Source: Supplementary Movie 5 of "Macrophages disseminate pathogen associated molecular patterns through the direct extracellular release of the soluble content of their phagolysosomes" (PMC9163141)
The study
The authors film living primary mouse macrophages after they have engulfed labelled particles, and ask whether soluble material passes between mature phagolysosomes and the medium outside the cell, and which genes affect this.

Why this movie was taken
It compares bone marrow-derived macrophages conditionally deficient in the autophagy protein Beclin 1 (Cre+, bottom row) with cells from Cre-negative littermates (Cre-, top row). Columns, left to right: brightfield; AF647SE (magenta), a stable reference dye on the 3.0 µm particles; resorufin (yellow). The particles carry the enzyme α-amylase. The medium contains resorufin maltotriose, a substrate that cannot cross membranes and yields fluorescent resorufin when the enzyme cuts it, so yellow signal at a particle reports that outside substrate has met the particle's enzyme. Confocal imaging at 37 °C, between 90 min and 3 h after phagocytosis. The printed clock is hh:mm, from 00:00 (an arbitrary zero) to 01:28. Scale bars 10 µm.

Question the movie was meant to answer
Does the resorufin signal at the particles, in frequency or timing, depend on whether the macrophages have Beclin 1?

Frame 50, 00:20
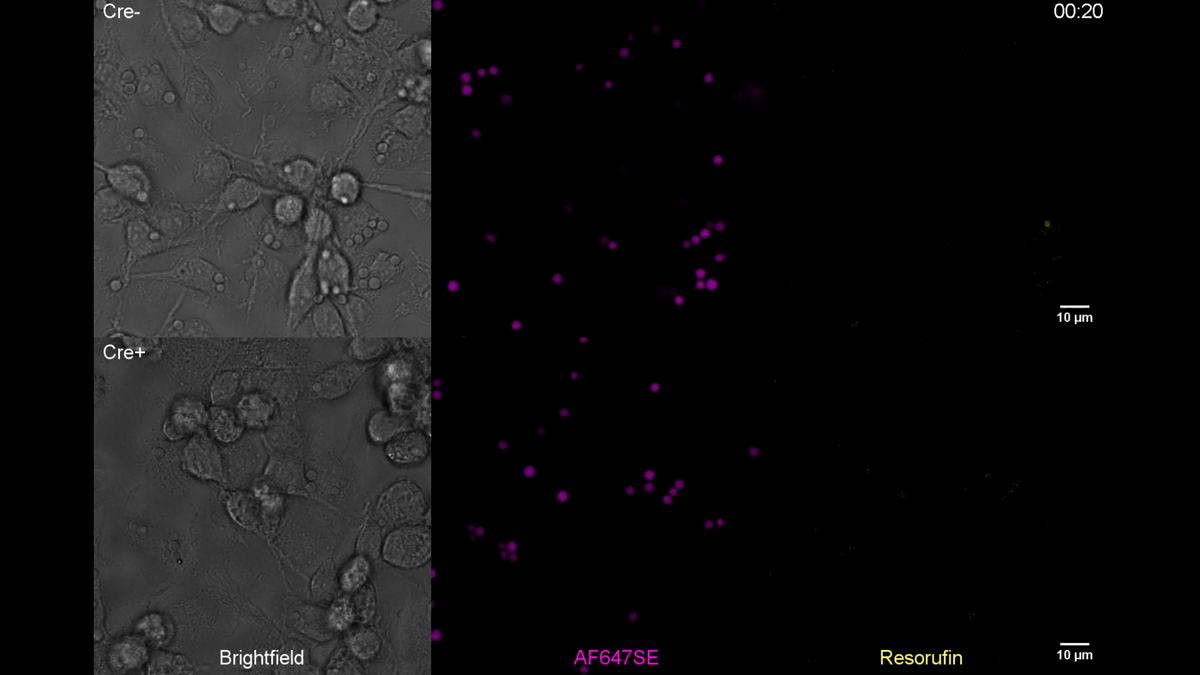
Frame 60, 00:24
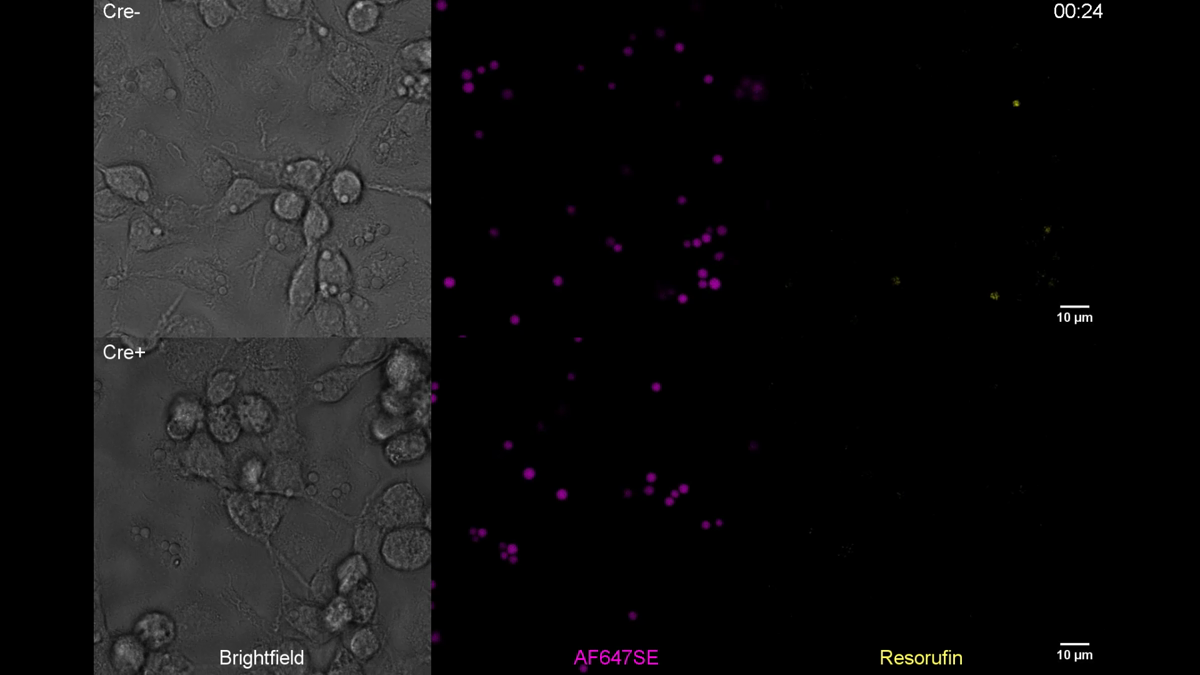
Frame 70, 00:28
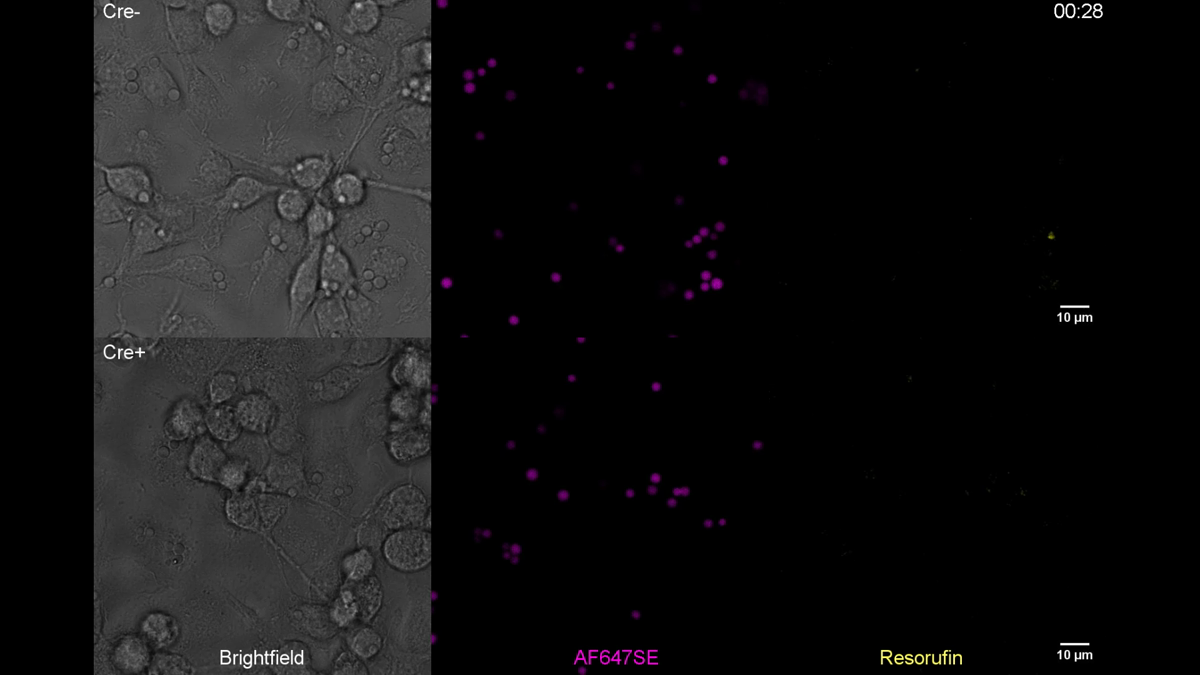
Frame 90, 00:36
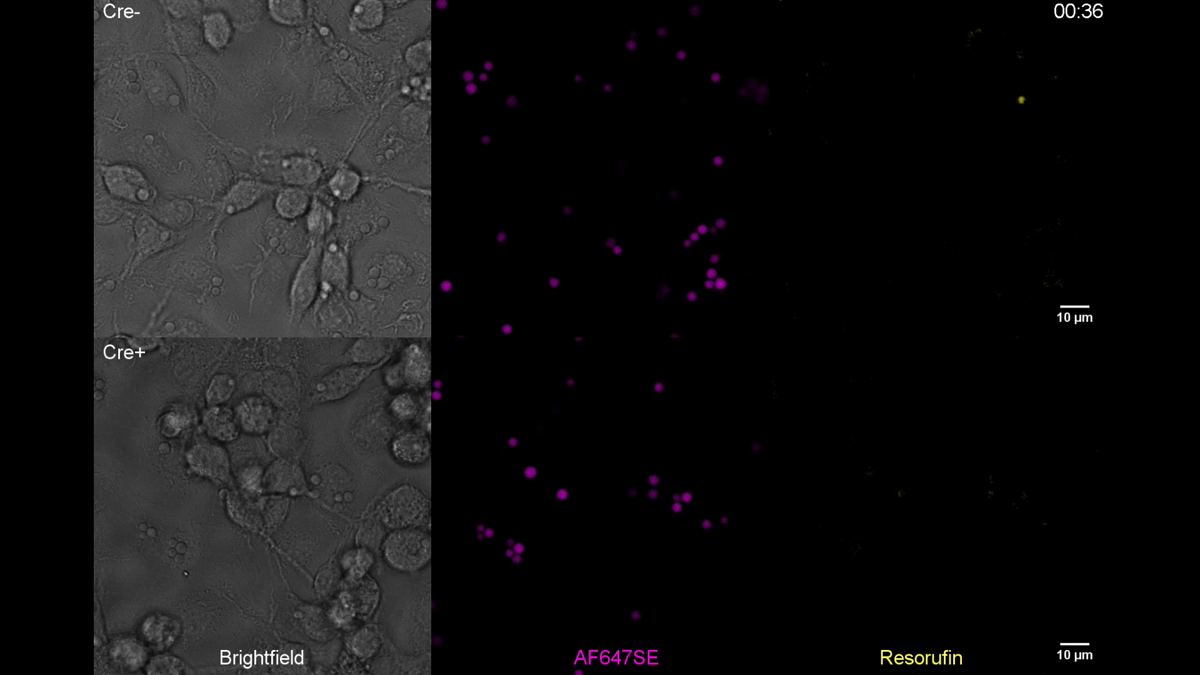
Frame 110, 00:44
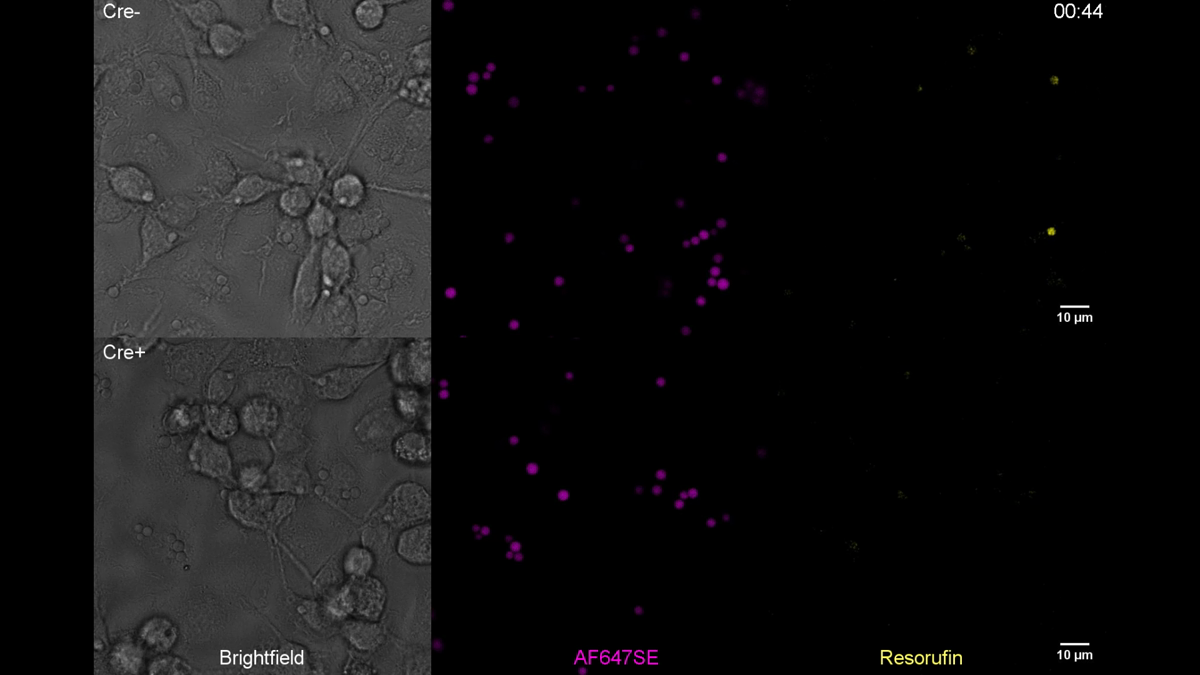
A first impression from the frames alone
The brightest resorufin tends to sit at particles with little or no reference dye. Seen: strong spots at 00:36, 00:52 and 01:08-01:20 coincide with round particles in brightfield that have weak or undetectable AF647SE, while the most strongly dyed particles stay near background. Two such spots drift with their brightfield particles in different directions, so they are not a fixed artefact. The background calls AF647SE a stable reference, so this inverse relation is unexplained. Inference, with competing causes: proteolysis strips dyed protein in very active compartments; amine-reactive dye inactivates amylase on heavily labelled particles; AF647 absorbs or quenches resorufin emission close to it; or these particles sit in a different, less acidic compartment. If real, selecting particles by AF647SE would miss the most active class.

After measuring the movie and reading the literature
Brightest enzyme flashes sit on nearly undyed beads
In one field of normal macrophages, three or four bead-like bodies with little or no reference dye gave the brightest signs that outside substrate had met bead enzyme; the cause is untested and three other movies do not clearly repeat it.

What is missing comes first. No z-stack, cell-free activity test or proof of enzyme on the undyed bodies is available, and the number of undyed beads that never flash could not be counted. The cause is untested.

Seen. The assay asks whether outside substrate meets enzyme on an engulfed bead. Each bead should also carry a far-red reference dye. In the one Cre-negative field, 3 of 22 flashing objects, A, B and C, are bright with little or no dye, and a fourth, D/E, has dye of about 30 in two flashes and 7 in its brightest. These four supply all 17 detections above 100 grey levels; 15 of 17 have dye at or below 10. The other 16 dyed objects peak at 19-86. Panels register within a pixel. A and B drift and at some times look like beads in brightfield, A sharply while its dye is nil. The first reader's sighting is real.

Against a wider claim. Per object, rho is -0.51 (p=0.015), but the group comparison runs from p=0.015 to 0.22 depending on D/E. Dyed objects alone show no significant trend (rho -0.38, p=0.14), and all tracked dyed particles none (rho 0.02). Two low-dye spots are weak. No other resorufin movie, 0 of 3, shows a clear undyed bead flash; in Movies 6 and 10 the flashing bead is among the most dyed. One edge spot in Movie 6 could not be classified. Figure 3f shows the flash on the brighter bead. Quenching or enzyme killed by dye is poorly supported.

Inferred. Uneven dye content among beads is likeliest. Loss of dyed protein is suggested by A alone, but other dim beads halve or double their signal, as focus would do, and a published trace keeps flat dye through three flashes. Vacuoles without a bead remain possible because the averaged ring is weak, as does channel-specific focus.

Meaning. An analysis that finds beads by dye could miss A and B. They make up much of the visible contrast with the Cre-positive field, where 0 of 10 detections are dyeless. One field per genotype says nothing about Beclin 1, which the paper measures elsewhere.

In the passages and figures I read, the paper reports no undyed flashing beads. Five searches found none. PMC10456865 normalises similar beads to a calibration dye. Dye against cell-free activity per bead, and a z-stack through one undyed flash, would settle it.

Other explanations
1. Particle-free vacuoles with imported substrate, cut by lysosomal alpha-glucosidase or shed amylase: 17%. For: no dye; weak averaged ring of about 3 px against 5-6 px for dyed beads. Against: sharp bead-like images at some times and pulsing. The authors argue against endocytic delivery because flashes come within minutes (plot).
2. Focus or channel offset hides the dye: 15%. For: dim tracks vary with focus, brightfield focus wobbles. Against: compact resorufin at the same xy with dye 0 over several time points; dyed flashes show both channels. No z-stack.
3. AF647 absorbs or quenches resorufin: 5%. For: dyed flashes dimmer. Against: no significant gradient among dyed beads; highly dyed beads flash in Movies 6 and 10.
4. Heavy labelling inactivates amylase: 5%, same counter-evidence, in Movie 6 with the same enzyme.
5. Different compartment pH: 3%, untestable here.
Excluded: fixed artefact (they drift), scale-bar text, panel registration, general bleaching (population ratio 0.97).

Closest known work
Nearest opened: PMC9163141 (source): same assay, repeated flashes on dyed beads with flat dye. Left as new: three or four bodies with little or no dye giving the brightest flashes in Movie 5. PMC10456865 (opened, passages only): cyanamide-coupled silica beads normalised to AF405, notes phagosome heterogeneity; no undyed active beads in the passages read. PMC9822498 (abstract only): lysine labelling is heterogeneous and can impair antibody affinity; no beads or amylase. PMC13027016 (abstract only): lysosomal cleavage of fluorogenic glycosides gives puncta; supports the vacuole rival, different cells and substrate. Five searches found no report of the pattern; open literature only.

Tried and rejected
A check event correlation included scale-bar text; redone in a check. Automatic grouping split B into three, corrected by hand in a check. A check gave nothing; redone in a check. Brightfield template search recovered only 248 of 680 known dyed positions and none of the undyed flashes, so its base rate (0 flashes among undyed matches) is not used. Small-bead idea: resorufin discs 5.4 px (B), 6.1 (A), 6.9 (C) against 5.5-8.2 in dyed flashes, so not distinct; dim beads only weakly smaller, rho 0.36. First scan of other movies picked up arrows and text; masked in a check.

